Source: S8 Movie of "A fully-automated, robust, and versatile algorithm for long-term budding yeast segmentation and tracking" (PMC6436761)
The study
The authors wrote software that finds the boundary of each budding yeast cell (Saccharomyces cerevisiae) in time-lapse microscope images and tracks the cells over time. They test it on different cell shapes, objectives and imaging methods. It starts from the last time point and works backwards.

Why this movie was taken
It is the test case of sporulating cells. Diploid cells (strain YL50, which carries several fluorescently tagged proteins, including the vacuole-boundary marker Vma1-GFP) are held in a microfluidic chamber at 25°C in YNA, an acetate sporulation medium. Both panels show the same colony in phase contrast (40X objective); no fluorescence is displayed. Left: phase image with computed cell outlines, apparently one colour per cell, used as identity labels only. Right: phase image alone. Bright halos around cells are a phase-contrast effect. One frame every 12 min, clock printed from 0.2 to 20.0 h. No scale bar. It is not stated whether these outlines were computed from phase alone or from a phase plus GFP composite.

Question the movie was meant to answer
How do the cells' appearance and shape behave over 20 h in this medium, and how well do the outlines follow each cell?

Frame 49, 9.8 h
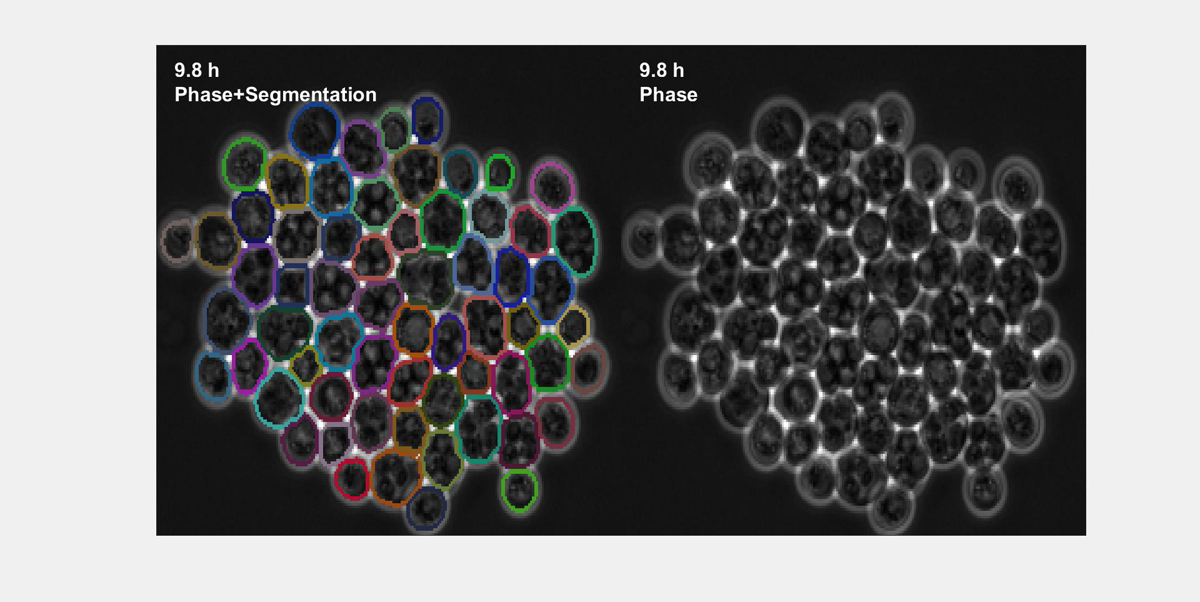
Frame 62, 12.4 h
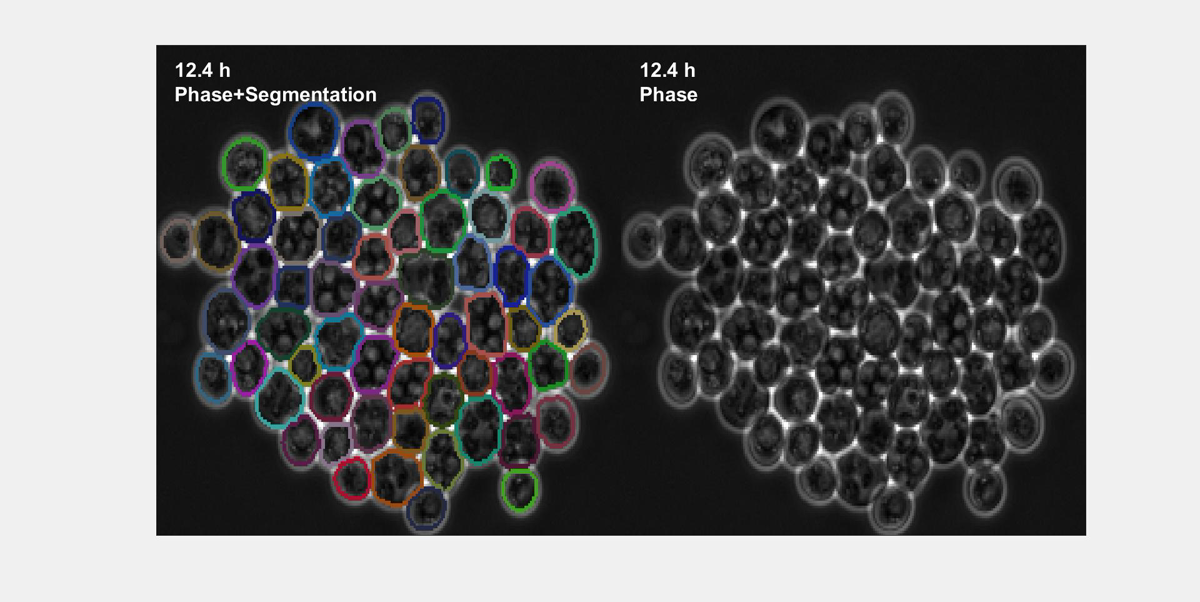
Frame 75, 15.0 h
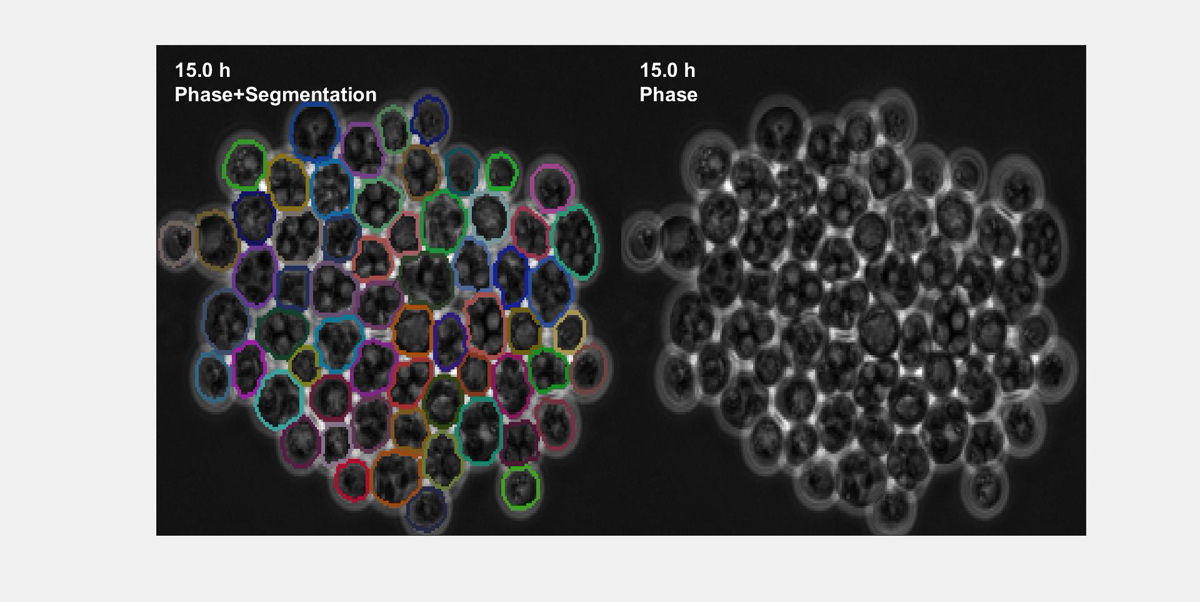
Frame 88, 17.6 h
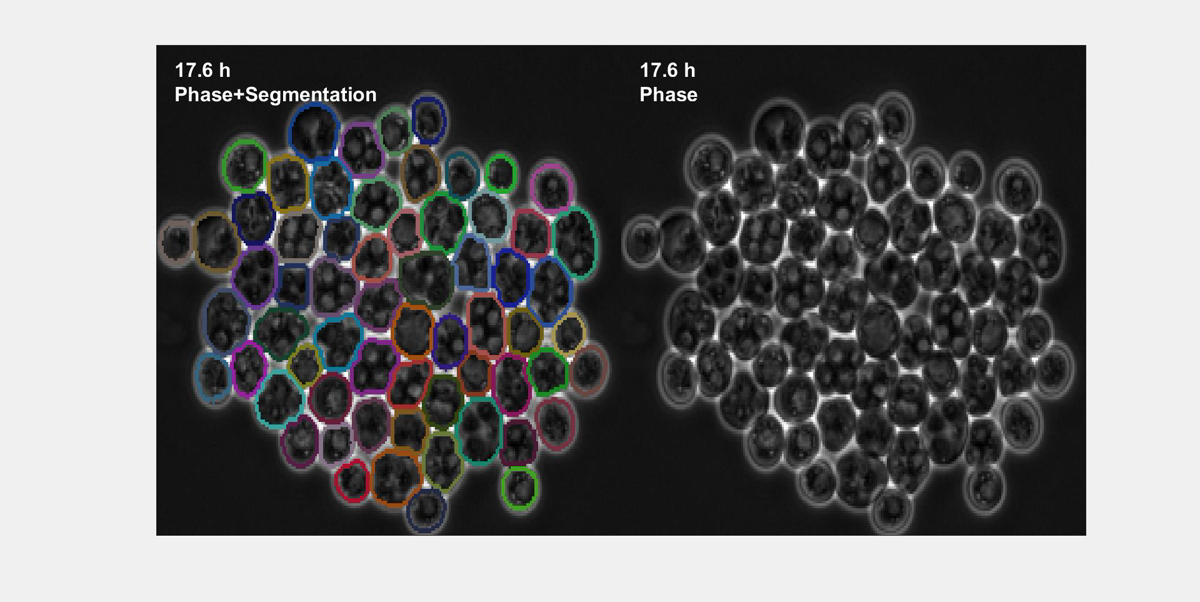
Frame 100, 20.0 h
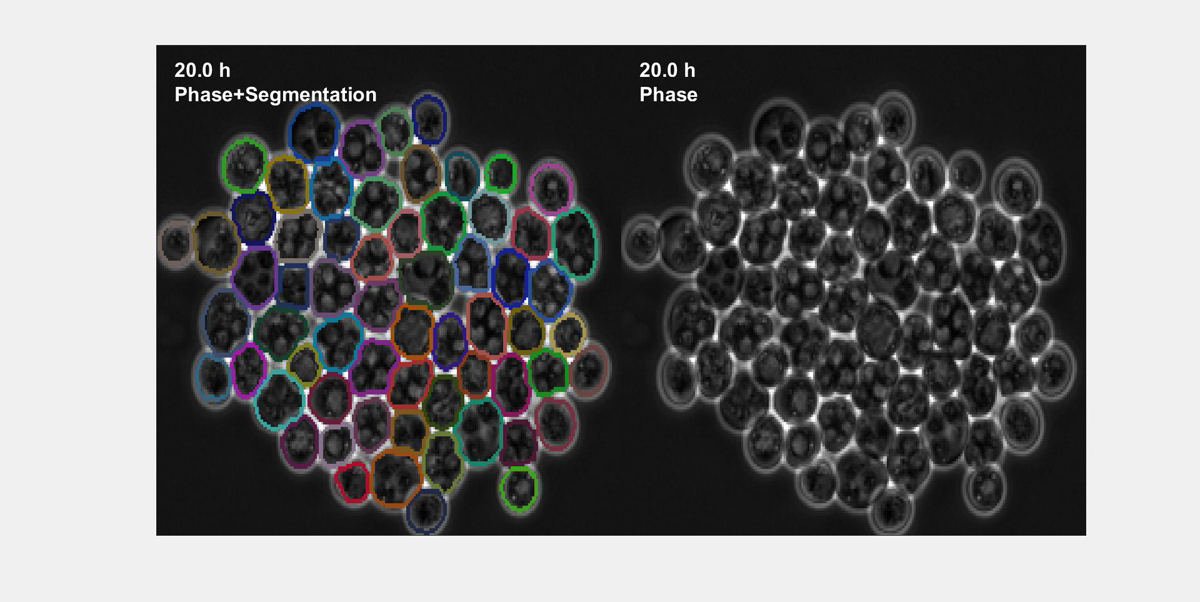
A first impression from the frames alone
Large cells hold several dark discs for many hours without collapsing. Seen: the lower right interior cell resolves into three or four large dark discs around a paler star-shaped centre by about 10-12 h and keeps this to 20 h while staying large. The cell toward the left edge has a similar set of dark lobes with pale partitions over much of the second half. Neither shows the one-step contraction. In the upper-edge cell the same kind of discs led to collapse in about 2 h. Inference: these cells may be held between spore enclosure and vacuole rupture, as if a checkpoint or trigger were missing. They could instead be non-sporulating cells with lobed organelles or large storage bodies.

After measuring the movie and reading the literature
Two yeast cells keep dark discs for hours
In one colony in sporulation medium, two yeast cells keep a few dark, spore-sized compartments for about 11 and 15 hours without shrinking or turning pale-centred as several neighbours do; they may be slow or stalled in spore formation, but nothing in the movie proves that the discs are spores.

The tests that would decide this, namely nuclear and prospore-membrane markers, Vma1-GFP over time and imaging past 20 h, cannot be run on these files. What follows is a confirmed appearance with an untested cause.

When diploid yeast sporulate, spores form inside the mother cell; its vacuole then ruptures and the ascus compacts. In six cells that I followed here, dark discs come first and pale-centred discs later. In the upper-edge cell the discs stand around a pale star from about 9 h and the cell loses 33% of its area at 11.2 h.

Both flagged cells (2 of 2, one colony) keep the dark-disc look. The lower-right cell has three discs and a pale star from about 9-10 h to 20 h; all three measured disc positions stay dark and its area rises slightly. The left cell has, by eye, three large discs and a small one from about 5 h, and no area step; two of its five measured positions are strongly dark, one becomes dark at about 9 h, and two are near zero, probably off-disc. The same measure showed a dark-to-pale change at 6 of 11 control positions and missed it in the upper-edge cell, where discs move, so I rely on the image strips as well.

The favoured reading is immature spores in slow or stalled cells (0.5). Disc footprint and the neighbours' sequence support it. Against it, the left cell's top disc is dark from the first frame, its pale walls look foam-like, and an automated search found six and seven minima rather than three and four. Lobed cytoplasm or storage bodies therefore stay at 0.3.

A missing checkpoint is not supported. Cells that finish spent from about 2 h to about 8 h in the dark-disc state, so two unfinished cells may be a tail. Nor does lack of collapse mark arrest: several cells gained pale discs with no 10% area drop.

Fig 8A of the paper shows this colony at about 20 h with Vma1-GFP. Unsporulated cells show a vacuole ring. The left cell is diffusely green, the right one dim, with no ring round star or discs. At that blur this neither confirms the squeezed vacuole nor meets the stated refuter.

The paper shows the cells without comment in the passages read. S9 is the same field, so there is no replicate. The nearest opened work (PMC10890087, PMC6711709) gives the order of events; what is left as new is a long uncompacted state in two cells.

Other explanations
1. Non-sporulating cells with lobed cytoplasm between vacuole folds, or storage bodies: 0.3. For: left cell's first-frame disc, unequal compartments, foam-like walls; automated blob counts above four. Against: spore-like footprint, similar stage in 6 neighbours that go on to pale discs, late paler spots.
2. Dead or dying cells frozen with enclosed spores: 0.12. For: near-static look, diffuse GFP. Against: right cell rearranges until about 13 h, left shows late changes; viability not measured.
3. Optical artefact (cell height or plane making mature spores look dark): 0.08. For: single plane. Against: neighbours in the same plane show pale discs; defocus is brief.
4. Missing checkpoint or trigger: a subset of the best explanation, below 0.1, no specific evidence.

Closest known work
Nearest: PMC10890087 (opened, passages), review: spore maturation involves rupture of the mother-cell vacuole, digestion of incompletely developed spores and compaction of the ascus. Same: the step these cells appear not to make. Differs: no single-cell waiting times in the passages read.
PMC6711709 (opened, passages), eLife 2019: vacuolar lysis after gamete formation clears left-over material; ndt80 null cells arrest in prophase I and do not lyse. Same: order of events. Differs: fluorescence; the arrest is before spores exist.
PMC7529410 (opened): keyword search gave no match.
PMC5100854 (abstract only): sporulation is relatively asynchronous, about entry rather than late maturation.
Eastwood et al. 2012 and Eastwood & Meneghini 2015: cited in PMC6711709, not opened.
Left as new: only that 2 cells in one colony kept a dark-disc, uncompacted look for about 11-15 h.

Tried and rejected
Whole-cell bright/dark blob index: did not show the visible change even in controls. Fixed-position disc contrast: worked at 6 of 11 control positions, failed in #5. Automated disc count: splits discs and picks edges. First watershed outlines failed, replaced; cells 24 and 31 still failed, so 24 was traced by outline colour. The ratios printed as 'first/last' in a check are last/first. Cell 55 as a long-delay case: too crowded to follow. Numerical Vma1-GFP: figure file not available to scripts, visual only. Cycling movie as negative control: could not be viewed.

